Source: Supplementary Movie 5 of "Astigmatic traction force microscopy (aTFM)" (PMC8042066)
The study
The authors combine traction force microscopy with single-frame astigmatic imaging of marker beads and TIRF-SIM imaging of the cell, to measure lateral and vertical forces of living cells on a soft gel.

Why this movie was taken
It applies the method to immune cell activation. One live RBL-2H3 cell (rat basophilic leukaemia, a mast cell model) lies on a 10 kPa silicone gel carrying anti-TNP IgE and 100 nm red fluorescent beads. Grey-white: TIRF-SIM image of F-actin (Lifeact-citrine) at the cell-gel interface. Colour overlay: size of the lateral displacement of the gel surface, relative to the first frame, from dark blue (0) to dark red (150 nm); it is interpolated from tracked beads and median filtered over 10 s and about 0.6 µm. It shows gel movement, not cell movement. Small arrows presumably give direction (not explained). Single panel, one frame per second, clock printed from 1 to 99 s. A 5 µm scale bar is stated but not evident in the frames checked.

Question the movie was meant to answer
Where, when and in which direction is the gel displaced laterally during activation, and how does the cell's shape and actin change meanwhile?

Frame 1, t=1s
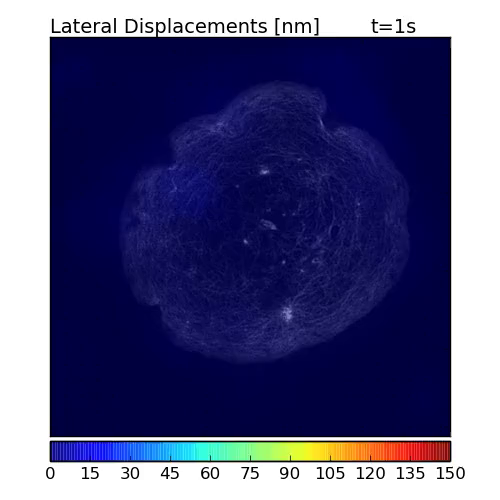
This RBL-2H3 cell, a mast cell model, is pressed against a gel carrying IgE, the ligand for its FcεRI receptors. In mast cells generally, clustering of IgE-bound FcεRI recruits Lyn and Syk, raises calcium, drives degranulation and remodels cortical actin. Actin polymerisation pushes the edge outward, while retrograde flow and myosin II can pull inward on whatever the receptors and adhesions grip. The soft gel yields to that pull, so the experiment can ask where and when actin rearrangement becomes force.

The cell is already well spread, so contact and probably receptor engagement began before the recording. Its margin forms broad lobes separated by clefts, suggesting that neighbouring stretches of edge have advanced unequally. Lifeact shows a dense belt of filaments curving parallel to the margin around a sparser centre, and no thick stress fibres. RBL cells activated on IgE-coated glass show a similar dense, circular contact in their first minutes (PMC6405992), so this is probably an early stage of activation. The largest bright focus, toward the margin, has filaments radiating from it. That is the form called an actin aster, which in these cells contains Arp2/3 (PMC6405992); the smaller foci cannot be identified from Lifeact alone.

The gel shows almost no displacement, as expected because this frame is the reference: existing tension is invisible, and only changes will register. The faint signal below 10 nm under one lobe may be early pulling or a result of the temporal filtering.

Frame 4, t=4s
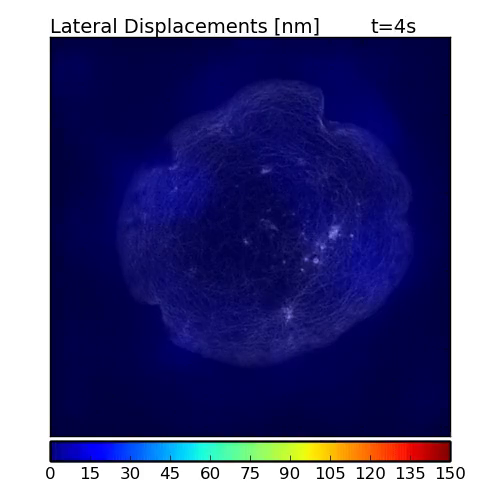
The cell closes a hole in its cortical actin within about three seconds. In the sector facing the right-hand lobe, the meshwork starts with a small oval gap; Lifeact then brightens around its rim, the ring narrows, and a compact focus fills the site. A new or brighter row of foci, one of them ring-shaped, appears alongside, and fine filaments begin to radiate from the group. In activated RBL cells, ring-like actin vortices turn into asters within seconds and Arp2/3 arrives just before the actin (PMC6405992), so the ring-to-focus change probably belongs to this self-organising series, driven by local nucleation. Cortical openings can also precede granule secretion in these cells, but the one followed in that work stayed open; this gap closes at once. Exocytosis followed by actin coating, or cortical repair, therefore remains possible but needs a granule marker.

Lobes on several sides edge slightly outward, consistent with continued polymerisation at the margin.

The gel now shifts by roughly 10–15 nm under the lobe peripheral to these foci, and the earlier patch across the cell persists and strengthens to about 15 nm, which favours real pulling there. The 10 s filter prevents tying either patch to the ring closure.

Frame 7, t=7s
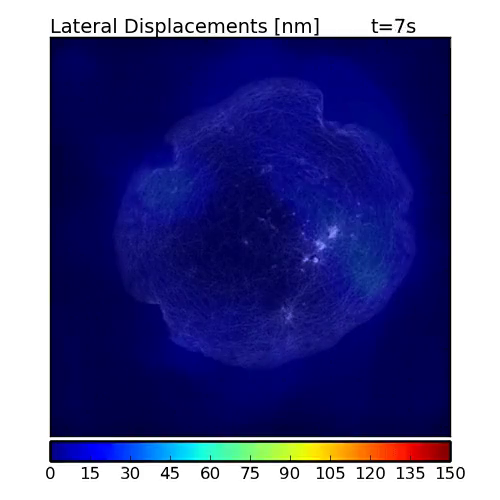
The cell is now loading the gel at two opposite places, with the quiet centre between them, as expected if its actin network pulls inward across the contact. Displacement climbs from about 15 to 25–28 nm beneath the lobe peripheral to the foci and beneath the lobe beside the cleft across the cell. This strengthens the case for real pulling, although direction cannot be read here, so inward traction remains an inference.

Both peaks lie inside the margin, which still creeps outward on several sides. Probably polymerisation extends the edge while actin flow or myosin II transmits tension through receptors and adhesions farther in. The second loaded lobe lacks a comparable focus cluster, so bright foci are not needed for traction.

Those foci nevertheless brighten, and a small dark gap opens beside the ring-shaped one. Toward the upper lobe, another compact focus loosens into a faint, ring-like outline. Local actin is turning over within seconds; pattern turnover between ring and focus, exocytosis, endocytosis or adhesion remodelling could each explain it.

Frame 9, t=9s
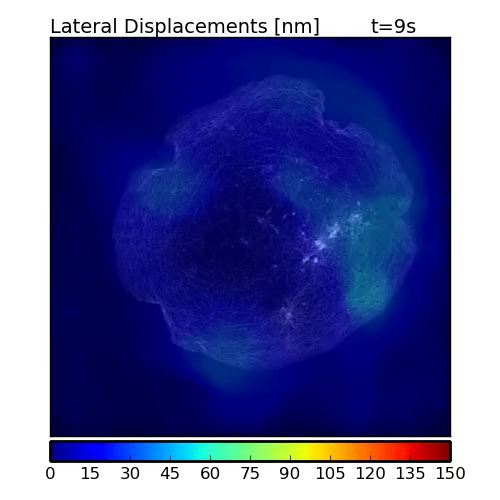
The cell is now engaging the gel around much of its periphery, rather than mainly at two opposed sites. Displacement beneath the lobe peripheral to the foci reaches roughly 40–50 nm and spreads along the lobe, with its peak nearer the margin. A new patch of about 30 nm straddles the lower edge, and weaker displacement appears under the interior near the foci and outside the upper-right margin. Since the elastic gel carries strain beyond the contact, movement outside the cell need not mean force is applied there. The still-quiet centre argues against whole-field drift and fits several peripheral regions pulling inward, although the arrows are too small to confirm direction.

The actin focus chain extends toward the loaded lobe: a new focus brightens there within two seconds, while the small gap beside the ring-shaped focus fills. Local nucleation probably spreads along this sector, perhaps downstream of receptor signalling, but the loaded lower edge again lacks comparable foci. The outline barely changes, so loading is outpacing spreading.

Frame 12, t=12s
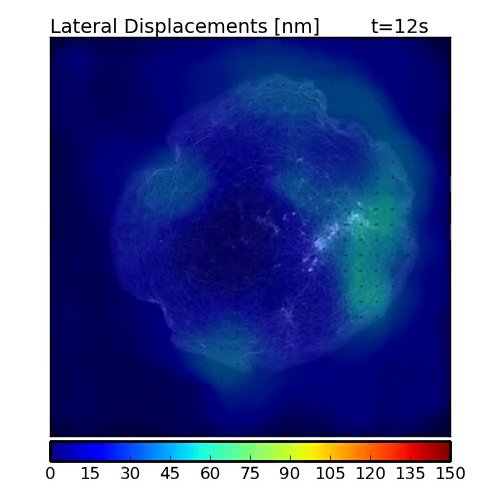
The cell now pulls hardest through a band a little inside the margin of the right-hand lobe, where displacement climbs steadily from about 40 to 54 nm in three seconds, though the 10 s filter blurs the true rate. The arrows here have grown enough to show an axis between margin and centre, and their heads appear to point inward. The authors' shear-stress map of the same cell (Supplementary Movie 7) also points inward by 10 s, so this is radial traction. The extreme edge moves the gel less than this band, consistent with polymerising actin at the rim and force transmission behind it.

The upper lobe joins in at about 35–40 nm while its edge creeps slightly outward, so pulling and spreading coexist. The lower edge and the lobe beside the cleft strengthen more modestly, and the centre stays quiet, supporting contraction from several sides.

Just behind the rim, the actin meshwork has lost roughly a quarter to a third of its Lifeact signal since the start while the rim and centre have nearly held theirs. The cortex is probably thinning there, since uniform probe fading would dim every zone. The focus chain meanwhile lengthens: Lifeact more than triples at its peripheral end between 8 and 12 s, beside one displacement maximum, while the inner foci rearrange. Actin assembly and loading may be coupled here, but the second maximum in the same band lacks foci.

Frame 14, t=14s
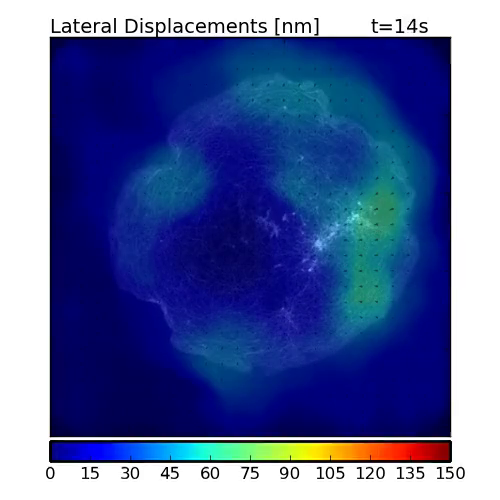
The cell is now recruiting more of its periphery into traction, drawing the gel taut around a still-quiet centre. In the right-hand lobe, displacement climbs steadily from about 54 to 60–63 nm. The maximum beside the peripheral end of the actin focus chain pulls slightly ahead of its focus-free partner, which is compatible with local actin assembly and loading being coupled there, though the difference is only a few nanometres.

The upper lobe and the lobe beside the cleft each rise to roughly 40–47 nm, and weaker displacement spreads along the adjoining left margin. The lower edge stays near 39 nm, so sectors load at different rates, perhaps because receptor engagement or myosin activity varies locally. Gel beyond the upper margin also moves more, probably strain carried elastically from beneath the cell.

The outline hardly changes, so this added displacement does not require visible retraction; internal actin flow or contraction could supply it. Within the focus chain, now near its brightest, actin gathers into narrower, more strand-like structures. A branched, star-shaped actin structure has also grown in the quiet central region, where the gel barely moves. Assembly of such bright patterns and traction on the gel are therefore not the same event.

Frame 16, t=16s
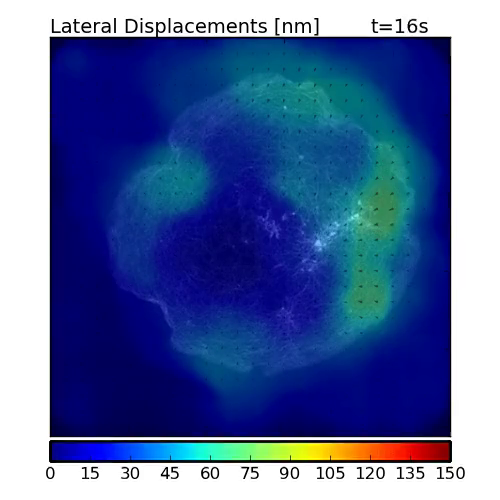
The cell keeps tightening its hold on the gel while its actin focus chain holds nearly steady. In the right-hand lobe, displacement rises from about 60–63 to 65–69 nm at both maxima. Over the same two seconds the chain stays close to its peak brightness, dimming by only about 5% at its peripheral end, while its actin spreads into a straighter, filament-fringed line. So this interval does not decide whether local assembly and loading are coupled: the focus-free maximum climbs about as fast as the one beside the chain, and the 10 s filter could hide a lag. The finer cortical network, with actin flow or whatever myosin II is present, could supply the pull in both places. Myosin II is sparse at the contact of RBL cells during spreading in earlier work (PMC6405992), so its share here is uncertain.

The upper lobe and the lobe beside the cleft each reach about 50–55 nm, and raised displacement now runs as an arc from the upper lobe into the right-hand one. Arrowheads in that lobe point inward, supporting contraction. The lower edge barely changes. The left margin creeps slightly outward, so slow spreading continues alongside the pull.

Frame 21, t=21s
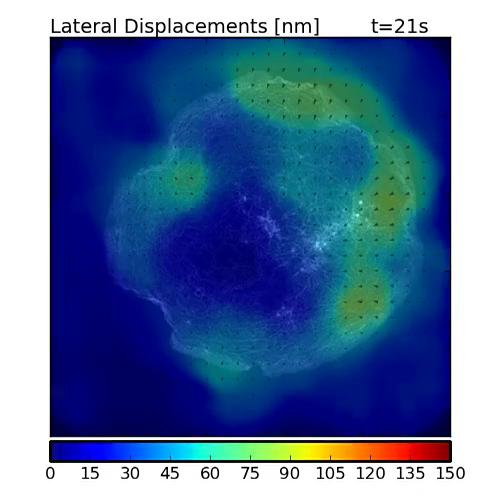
The cell is now loading its upper lobe fastest, evening out tension around its periphery. Displacement there climbs from about 55 to 72 nm in five seconds, while the right-hand lobe gains less, from 65–69 to about 78 nm. That lobe may be nearing a balance between cortical pull and gel resistance, or its grip may be starting to slip. The two lobes now form one nearly continuous loaded arc.

The lobe beside the cleft reaches about 60 nm at a compact spot. The lower edge, which had been nearly steady, resumes to about 50 nm, its peak now close to the margin. Small inward-leaning arrows in several sectors favour contraction, while the left and right margins still creep outward.

The focus chain becomes more diffuse and loses roughly a sixth of its brightness, leaving discrete puncta at its peripheral end, while displacement beside it continues to rise. A small actin ring appears in the quiet interior toward the lower edge; a self-organising actin vortex, exocytosis or endocytosis could produce it, but its fate must be followed.

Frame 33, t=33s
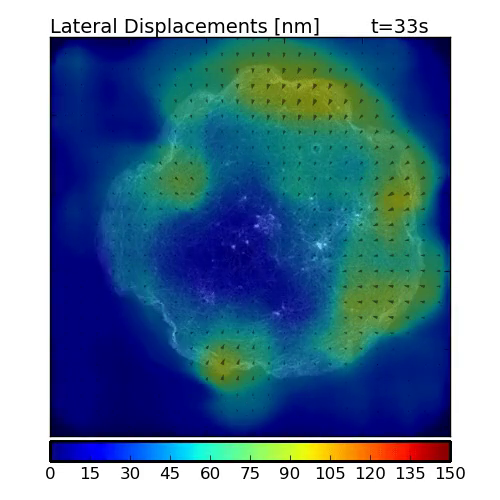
The cell is now pulling its gel inward from nearly the whole periphery: in each sector the arrows point toward the quiet centre, so contraction is well supported. The lower edge loads fastest, climbing from about 52 to 88 nm at one compact spot on the margin, where a stable anchorage probably concentrates tension. The authors' shear-stress map of the same cell (Supplementary Movie 7) makes it the most heavily stressed site, near 0.2 kPa. The upper lobe reaches about 93 nm while its edge advances, and the right-hand lobe rises more slowly, to 83–91 nm, its lower peak broadening to the margin. Nothing relaxes, so slip looks less likely.

Over the same 12 s the focus chain fades by more than half while displacement beside it keeps rising, so bright foci and sustained pull come apart. The meshwork behind the rim is also well below its starting brightness, although the cell has spread by over a fifth since the start. Cortical disassembly is known to follow FcεRI activation in these cells (PMC6405992), so pull is growing while the visible cortex thins.

Actin foci gather in the quiet centre, and a diffuse patch brightens where the earlier ring lay. Near the cleft lobe, another small ring condenses to a focus within about two seconds at 24–26 s, then fades by 32 s, while a separate ring appears toward the upper lobe. Vortex-to-aster turnover, exocytosis followed by actin coating, or endocytosis could produce these.

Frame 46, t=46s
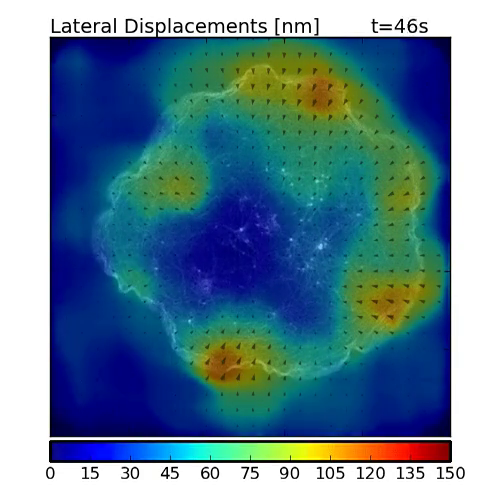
The cell is now concentrating its inward pull at a few peripheral anchorages. Displacement climbs to roughly 110–115 nm at the lower edge and in the upper lobe, and about 106 nm at the lower peak of the right-hand lobe, each narrowing to a compact spot. The upper lobe and right-hand spot slow after about 42 s. The right-hand lobe's upper peak stops at about 90 nm instead of rising with the others; load shifting to its neighbour, or a grip that has reached its limit, could explain it.

Meanwhile Lifeact condenses along much of the margin into a sharper, wavy band, possibly actin bundling, ruffling or folding as the edge meets contractile tension. Just behind this band the meshwork has fallen to roughly half its starting Lifeact signal in nearly all sectors. Spreading over a larger area explains only part of that loss, so cortical actin is probably being disassembled. Growth continues locally: the margin pushes outward to partly fill the cleft, and the left edge creeps on. A small new loaded site of about 60 nm appears at the lower-left margin where the band buckles.

The interior foci scatter and regroup over gel that remains nearly still at the centre, again separating them from the strongest pull.

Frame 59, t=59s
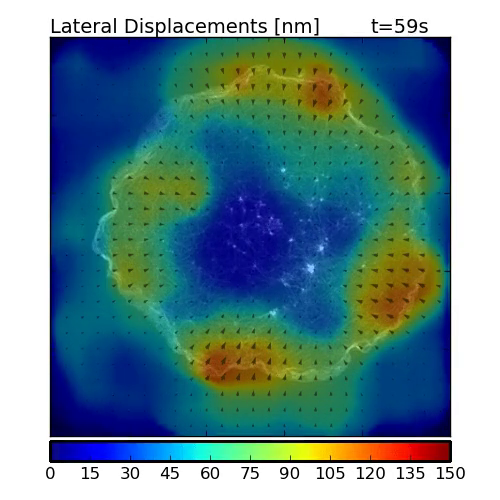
The cell brings its left flank under tension, closing the main gap in a ring of inward pull. Displacement there climbs from about 60 to 87 nm, mostly between 50 and 55 s, joining the cleft lobe to the lower-left site. Arrows along this flank point toward the quiet centre. The wavy Lifeact band at the lower left straightens as load rises, as if slack cortex were being drawn taut, perhaps by myosin II.

Elsewhere the pull spreads around existing anchorages, so the concentration I described at 46 s was temporary. The lower-edge peak gains little, to about 118 nm, but its high zone extends along the margin; the loaded right-hand zone also widens and reaches about 116 nm. The former upper peak of that lobe eases from about 90 to 83 nm, which favours load shifting to its neighbour, though slip remains possible.

Inside the lower edge, one small actin focus brightens around 50–53 s and stays put, unlike the rapidly fading rings, perhaps a longer-lived aster, adhesive or endocytic site.

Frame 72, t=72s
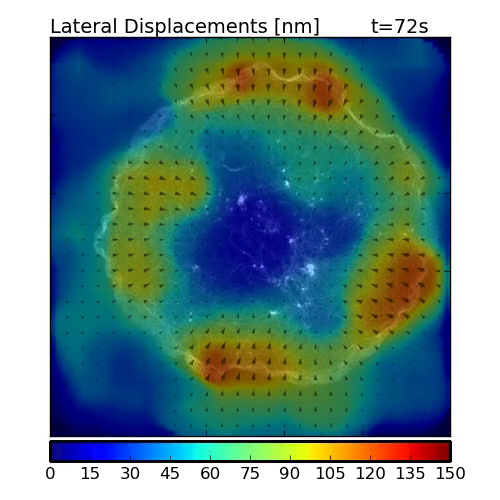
The cell is approaching a sustained contraction in which its strongest anchorages hold while weaker neighbours catch up. The lower edge stays near 120 nm and the upper lobe's main peak rises only to about 120 nm, whereas the second peak in that lobe climbs from about 103 to 118 nm. The loaded right-hand zone also broadens along the margin to about 120 nm, and the left flank creeps from 87 to 93 nm. In the authors' shear-stress map of the same cell (Supplementary Movie 7), the peak stresses in the lower, right-hand and upper zones stay close to 0.21–0.22 kPa. Held stress means continued tension, so pull is probably nearly balanced by gel resistance.

The lower-left Lifeact band loosens into a broader veil, and the buckled edge beside the lower cleft smooths out. Slack membrane may be unfolding or spreading there; either way, the edge is not collapsing inward under load.

In the nearly still centre, one actin focus enlarges and brightens around 68–70 s, and a small new one appears toward the left flank. The focus inside the lower edge persists, supporting a longer-lived structure, but its identity remains open.

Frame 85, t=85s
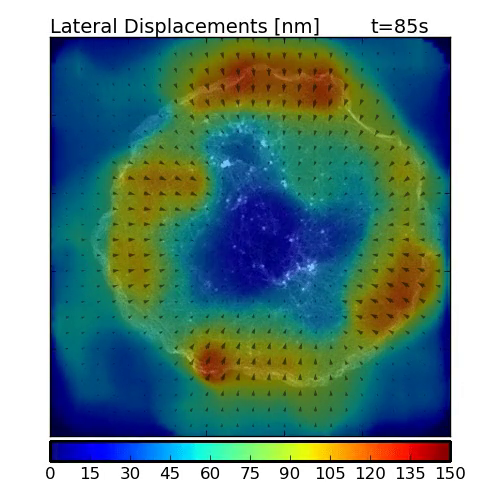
The cell abruptly builds actin around a clearing in its cortex, between the cleft lobe and the upper lobe. The patch is nearly empty of Lifeact at 70–71 s. A thin arc then lines its edge, becomes a smooth C-shaped rim by 73–74 s and two facing bands by 75 s; the lower band breaks into bright foci by 78–79 s, and puncta then spread outward into a ragged ring by 85 s. Nucleation at the edge of a cleared zone fits the actin reassembly seen in activated RBL cells, where a wave of vortices and asters closes actin-free areas (PMC6405992). Those authors found the membrane still on the surface beneath cleared actin, which makes simple membrane settling less likely here, though TIRF alone cannot exclude it. Displacement here stays near 50 nm, so this assembly adds no obvious lateral pull.

At the periphery, load redistributes rather than relaxing. The upper lobe's two peaks merge into one band of about 120–124 nm, and the cleft lobe reaches about 107 nm. The lower edge holds about 123 nm at one anchorage while its neighbour falls slightly, to about 102 nm; the right-hand zone narrows as its upper part eases.

The focus inside the lower edge holds until about 75 s and is gone by 82–83 s, so it was longer-lived than the rings but not a stable anchorage.

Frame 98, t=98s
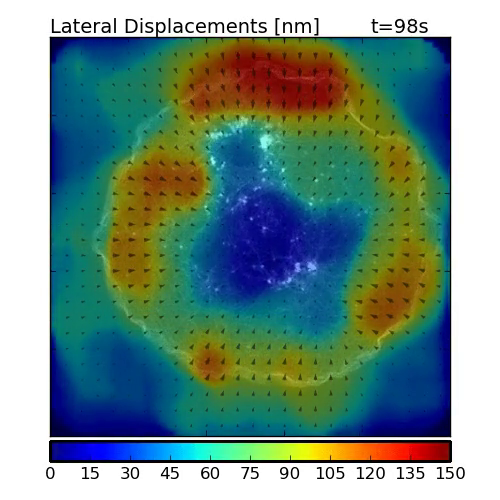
The cell keeps enlarging its actin ring while its peripheral contraction changes little. Bright Lifeact in and around the ring nearly doubles from 85 to 98 s. Most of it accumulates in one cluster on the side away from the cleft lobe and along the upper rim; the side facing the cleft lobe peaks near 93 s and then thins, and the side toward the cell centre stays sparsest. Local nucleation continues around a patch that remains dim, which favours an actin wave or reassembly front over membrane settling. Cdc42- and F-BAR-dependent actin waves are known from stimulated mast cells (PMC10985548), but no wave marker is present here.

Gel displacement under the upper lobe rises from about 124 to 137 nm, and the cleft lobe, left flank and upper-right margin gain about 10 nm. At the same time the lower anchorage falls to about 115 nm and the right-hand zone to about 114 nm, and the stillest spot itself shifts. A small translation of the whole gel toward the lower right would produce this pattern, so much of it is probably drift. The authors' shear-stress map (Supplementary Movie 7) supports that: peak stress in the upper lobe stays near 0.19–0.20 kPa, though its stressed area broadens, and the highest stress remains in the right-hand zone, at about 0.24 kPa, followed by the lower anchorage. The brighter ring therefore has no demonstrated link to stronger pull beside it.

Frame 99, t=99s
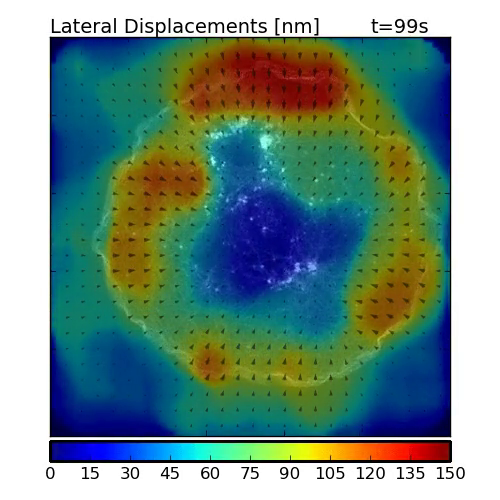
The cell holds its contraction in the final second without visible change. The upper lobe stays near 137 nm, and arrows around the margin still point toward the quiet centre. The actin foci bordering the ring also keep their places. With 10 s filtering, a one-second step could not reveal a fast change in pull, so this steadiness says little about the underlying dynamics.

Over the whole recording, the cell built an almost complete ring of inward pull while its contact area grew by about a third, probably because the cortex contracts against peripheral anchorages as polymerisation maintains the edge. The meshwork behind the rim lost well over half of its Lifeact signal, and bright actin structures mostly formed away from the strongest pull. A thin, sharpened peripheral cortex therefore probably carries much of the tension. In the authors' shear-stress map of the same cell (Supplementary Movie 7), average stress was still creeping up at the end but its peaks had levelled off, so the cell was close to a sustained contraction and had not begun to relax.

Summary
Receptors and adhesions tie this cell's cortical actin to the gel, so tension in that network drags the gel inward. At 1 s the cell is already spread and lobed, with a dense belt of actin filaments; earlier tension is invisible because this frame is the reference. By 7–12 s it loads the gel at separate peripheral sites, most strongly beneath the right-hand lobe. The upper lobe nearly catches up by 21 s, the lower edge by 33 s, and the left flank mostly at 50–55 s, nearly completing a ring of pull around a quiet centre. Peak stresses level off between about 40 and 60 s. The upper lobe ends with the largest displacement, about 137 nm, but the highest shear stress in the authors' companion map (Supplementary Movie 7) lies in the right-hand zone and lower anchorage.

Meanwhile the cell fills clefts, becomes slightly rounder and enlarges its contact by about a third. The actin belt behind the rim falls to roughly half its starting signal by 46 s and keeps thinning, while the rim sharpens into a wavy band. Bright foci appear as a chain that peaks at 13–15 s, then as central groups, and after 72 s as a ring around a cortical clearing that is still growing at the end.

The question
The movie answers this clearly for the pattern of lateral displacement, but only partly for its cause. Displacement concentrates at and just inside the margin, starts locally (12 s), becomes an arc (21 s), then forms a nearly complete ring (72 and 99 s). Arrows point inward from about 12–14 s, in every sector by 33 s. The cell spreads while its actin redistributes from a broad belt to a marginal band and central patterns. Falling cortical actin and bright actin patterns match FcεRI-activated RBL cells on glass (PMC6405992), where cells without antigen neither spread nor formed such patterns.

The 10 s filter blurs onset and order. Displacement is neither stress nor vertical force, and late changes of about 10 nm probably include gel drift. A HeLa cell measured the same way (Supplementary Movie 1) also builds displacement steadily from its first frame, so the build-up alone is not a sign of IgE signalling. With one cell and no receptor, calcium or myosin marker, the movie cannot show that activation, rather than spreading alone, produced the pull.

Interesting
1. Pull grows while the visible cortex behind the rim loses more than half its Lifeact. Spreading accounts for only part of the loss, and the rim and centre dim far less, so probe fading is an unlikely full explanation. Perhaps myosin II arrives as the network thins: in earlier RBL work it was sparse during spreading and rose as actin fell (PMC6405992). The mismatch is clear; the mechanism is a guess. Image myosin IIA, paxillin and FcεRI together, add blebbistatin, and measure unfiltered displacement.

2. An actin ring assembles at the edge of a cleared patch (72–98 s). It may be a reassembly front or a wave as reported in mast cells, and I am moderately confident of new nucleation. Stress in the neighbouring lobe broadens slightly but its peak does not rise, so coupling to pull is not shown. RBL actin patterns contain Arp2/3 (PMC6405992), whereas mast-cell waves persist under Arp2/3 inhibition but not formin inhibition (PMC10985548); inhibit each during traction measurement, with a membrane dye.

3. Small actin rings close to foci within seconds (1–4 and 24–26 s). They may be vortices turning into asters, or actin around fused or internalised membrane; my confidence in any one is low. Co-image Arp2/3 with pH-sensitive VAMP8 or CD63 and clathrin, and compare unstimulated cells.

